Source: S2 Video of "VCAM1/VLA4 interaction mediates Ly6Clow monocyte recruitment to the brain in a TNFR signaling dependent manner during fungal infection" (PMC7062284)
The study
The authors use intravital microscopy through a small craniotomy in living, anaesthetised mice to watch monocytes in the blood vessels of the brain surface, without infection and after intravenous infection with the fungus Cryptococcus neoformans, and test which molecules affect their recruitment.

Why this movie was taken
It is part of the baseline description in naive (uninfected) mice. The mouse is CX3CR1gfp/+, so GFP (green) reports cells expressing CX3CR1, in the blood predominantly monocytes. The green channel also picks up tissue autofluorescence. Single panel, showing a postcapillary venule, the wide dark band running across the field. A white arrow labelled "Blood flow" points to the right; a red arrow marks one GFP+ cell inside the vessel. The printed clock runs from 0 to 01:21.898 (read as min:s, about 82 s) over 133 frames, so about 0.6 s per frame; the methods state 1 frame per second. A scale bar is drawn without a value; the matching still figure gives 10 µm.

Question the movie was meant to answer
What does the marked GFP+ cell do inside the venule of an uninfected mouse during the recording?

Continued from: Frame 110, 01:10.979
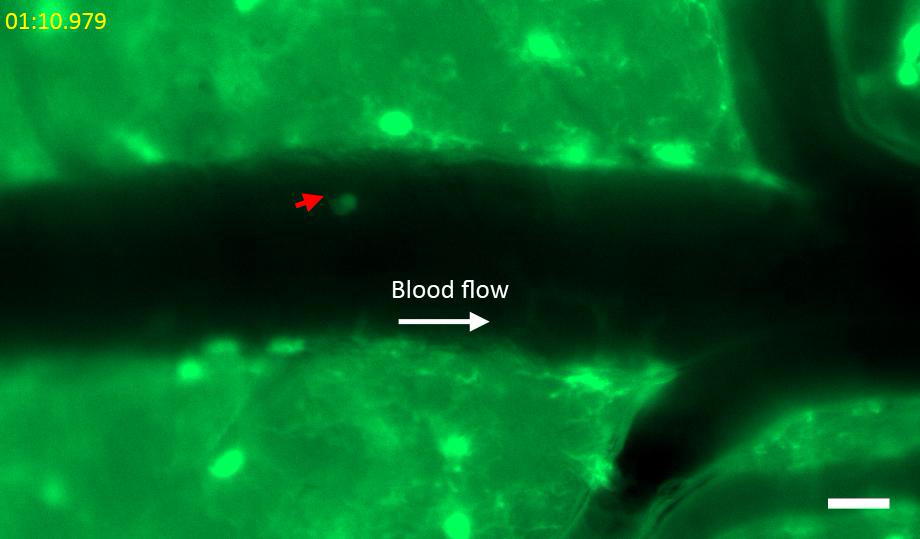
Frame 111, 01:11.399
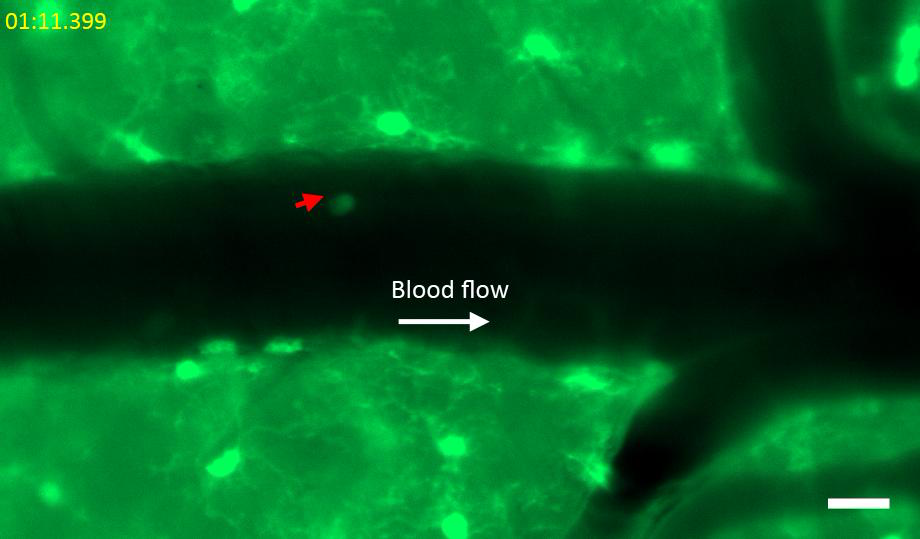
The monocyte stays firmly adherent to the venular endothelium, still at about 71 s of contact. Over this 0.4 s, it and the microglia-like cells on both sides of the venule shift slightly upstream by similar amounts, so the brain has swung back. At the cell's slow pace, no crawl should be measurable in so short a time, and none is. Rolling at the tens of micrometres per second seen in some other venules would have carried the cell visibly downstream even here.

Fine microglial processes sharpen beside the upstream stretch of the venule, while those near the downstream branch and the faint strands over the lumen fade. In other studies, microglial processes move only micrometres per minute, so this is a tilt or depth shift of the tissue. The monocyte keeps its elongated outline and its dim inward and upstream skirt through the refocus, which supports a real asymmetry in the cell. There is no sign of release.

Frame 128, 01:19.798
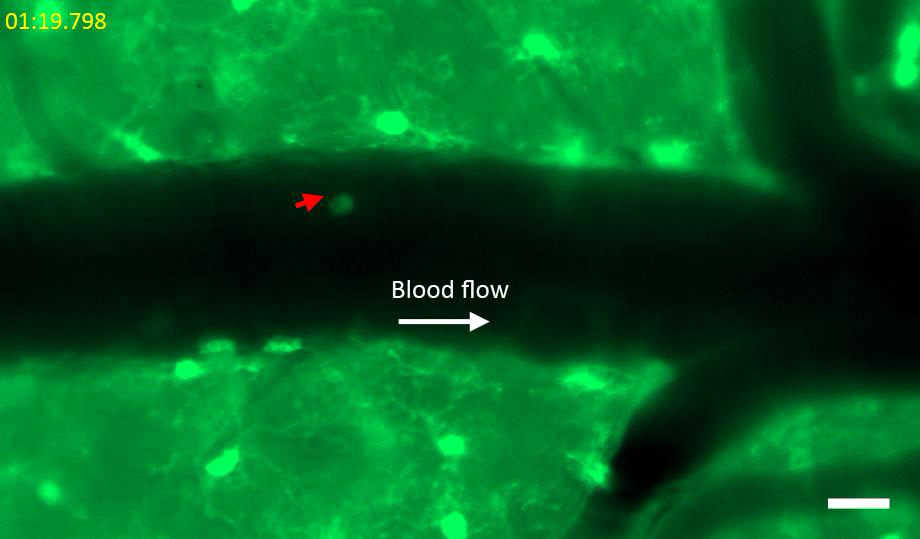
The monocyte stays firmly adherent to the venular endothelium, with contact now lasting about 80 s. Over these 8.4 s it creeps another 0.06 of its diameter, mainly inward, while the microglia-like cells on both sides of the venule keep nearly the same places. The total is now about 0.6 of a diameter. Steady patrolling at 10 µm per minute would have carried it about 13 µm, well over its own diameter even if the bar represents 20 µm, so this crawl is several times slower.

Individual adhesion bonds usually turn over within seconds in other studies, so the cell is probably held by a cluster in which new bonds form as old ones break. If bonds form mainly on one side, the same turnover can move the cell while it stays attached. It remains small and somewhat elongated, with the dimmer margin still on its inward and upstream side.

The very faint patch near the opposite wall, upstream, keeps its place and brightness. It could be an out-of-focus cell or a perivascular macrophage, so whether this monocyte is the only adherent cell here remains uncertain.

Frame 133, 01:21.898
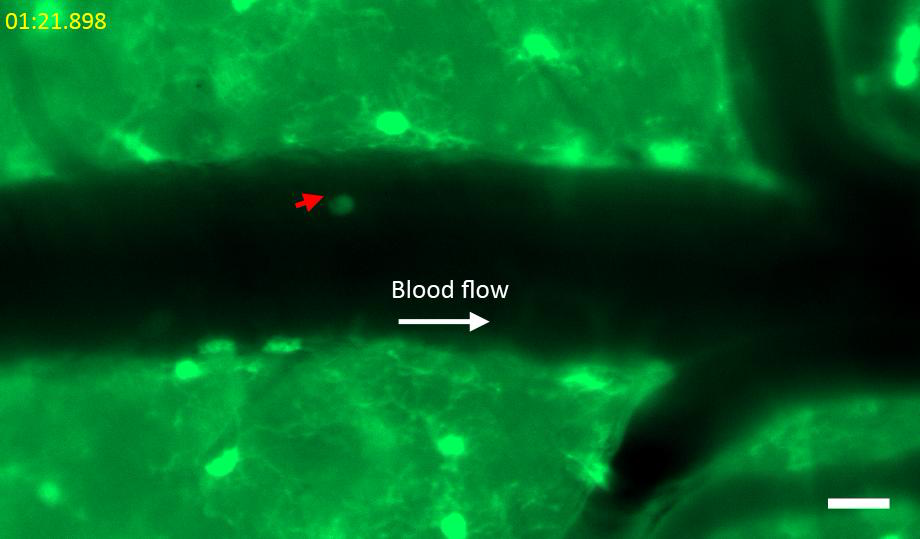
The monocyte is still firmly adherent to the venular endothelium as the recording ends. Over the last 2 s, neither it nor the neighbouring microglia-like cells move measurably, and the cell keeps its compact, slightly elongated shape with a dimmer inward and upstream margin. It was already attached at the start, so 82 s is a minimum for its contact: neither capture nor detachment was seen.

The movie therefore shows sustained firm adhesion with very slow crawling, about 0.6 of a cell diameter in 82 s, across the flow and slightly against it, in a venule with no infection. For a monocyte about 8 µm across, that is roughly 3.5 µm per minute, below the 9 to 17 µm per minute reported for patrolling in several healthy venules (PMC5742122). A set of bonds that is continually renewed is probably holding and moving the cell, but the GFP reporter identifies neither the molecules nor the monocyte subset. Later exit from the vessel or return to the blood remains possible.

The endothelium may not be fully at rest, because a craniotomy can itself mildly activate surface vessels. One cell also cannot show how common such adhesion is; that needs counts across venules and mice.

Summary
Brain venule endothelium can hold circulating monocytes through adhesion bonds that resist blood flow; a bound cell can then stay arrested, or crawl by renewing bonds at its front. The marked CX3CR1-GFP+ cell, presumably a monocyte, is already attached at 0 s and still attached at 82 s, without rolling, release or visible exit from the vessel. Much of its apparent motion is brain pulsation shared with the microglia-like cells.

Once that shared motion is removed, the monocyte creeps steadily inward and slightly upstream: by about 0.15 of its diameter at 23.5 s, 0.43 at 51 s, 0.48 at 64 s and 0.61 at 82 s. The creep slows between about 51 and 64 s and then resumes. The speed is about 1.8 µm per minute if the bar is 10 µm. The cell would then be only about 4 µm across, so the bar probably represents more; for a monocyte about 8 µm across the speed is roughly 3.5 µm per minute. From about 40 s the cell also changes shape, gaining a dim extension on its inward and upstream side while its body stays compact.

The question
The marked cell stays inside the venule for all 82 s, firmly attached, and creeps slowly across the wall and slightly against the flow. The movie clearly answers whether it stays or is carried away: it is present in every frame. It also supports slow crawling over complete arrest, because the cell moves about 0.6 of its diameter while the nearer wall, the tissue cells on both sides and faint strands over the lumen keep their places, and a sudden refocus at 62 s hardly shifts it. A contribution from movement in depth cannot be fully excluded. Another recording of an uninfected mouse from the same study shows a monocyte crawling at a similar pace, about 2.6 µm per minute. Capture, detachment and the adhesion molecules are not shown, and one cell cannot establish how common this behaviour is.

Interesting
1. The monocyte's net displacement is mainly across the flow and slightly upstream. This could be integrin-driven crawling, since drag alone would push it downstream; upstream and perpendicular paths are known for patrolling monocytes elsewhere (PMC5742122). Confidence is moderate to good for the movement, low for the molecule. Test it with a vessel-wall label, longer three-dimensional imaging, and antibodies blocking LFA-1, Mac-1 or VLA-4.

2. The cell is nearly round at first, then shows a thin upstream fringe at about 51 s and a broader, dim inward and upstream skirt from about 62 s to the end. This could be a leading protrusion. Confidence is moderate, because it persists through focus changes and faces the direction of travel, but blur and the printed arrow beside the early fringe limit the detail. A membrane label with faster confocal or two-photon imaging would show its form.

3. A very faint, stationary patch near the opposite wall is present throughout. It could be a second adherent monocyte or a perivascular macrophage, so adhesion may not be limited to one cell. Confidence is low. Depth imaging with a plasma dye and labels for Ly6C and CD206 could locate and identify it.

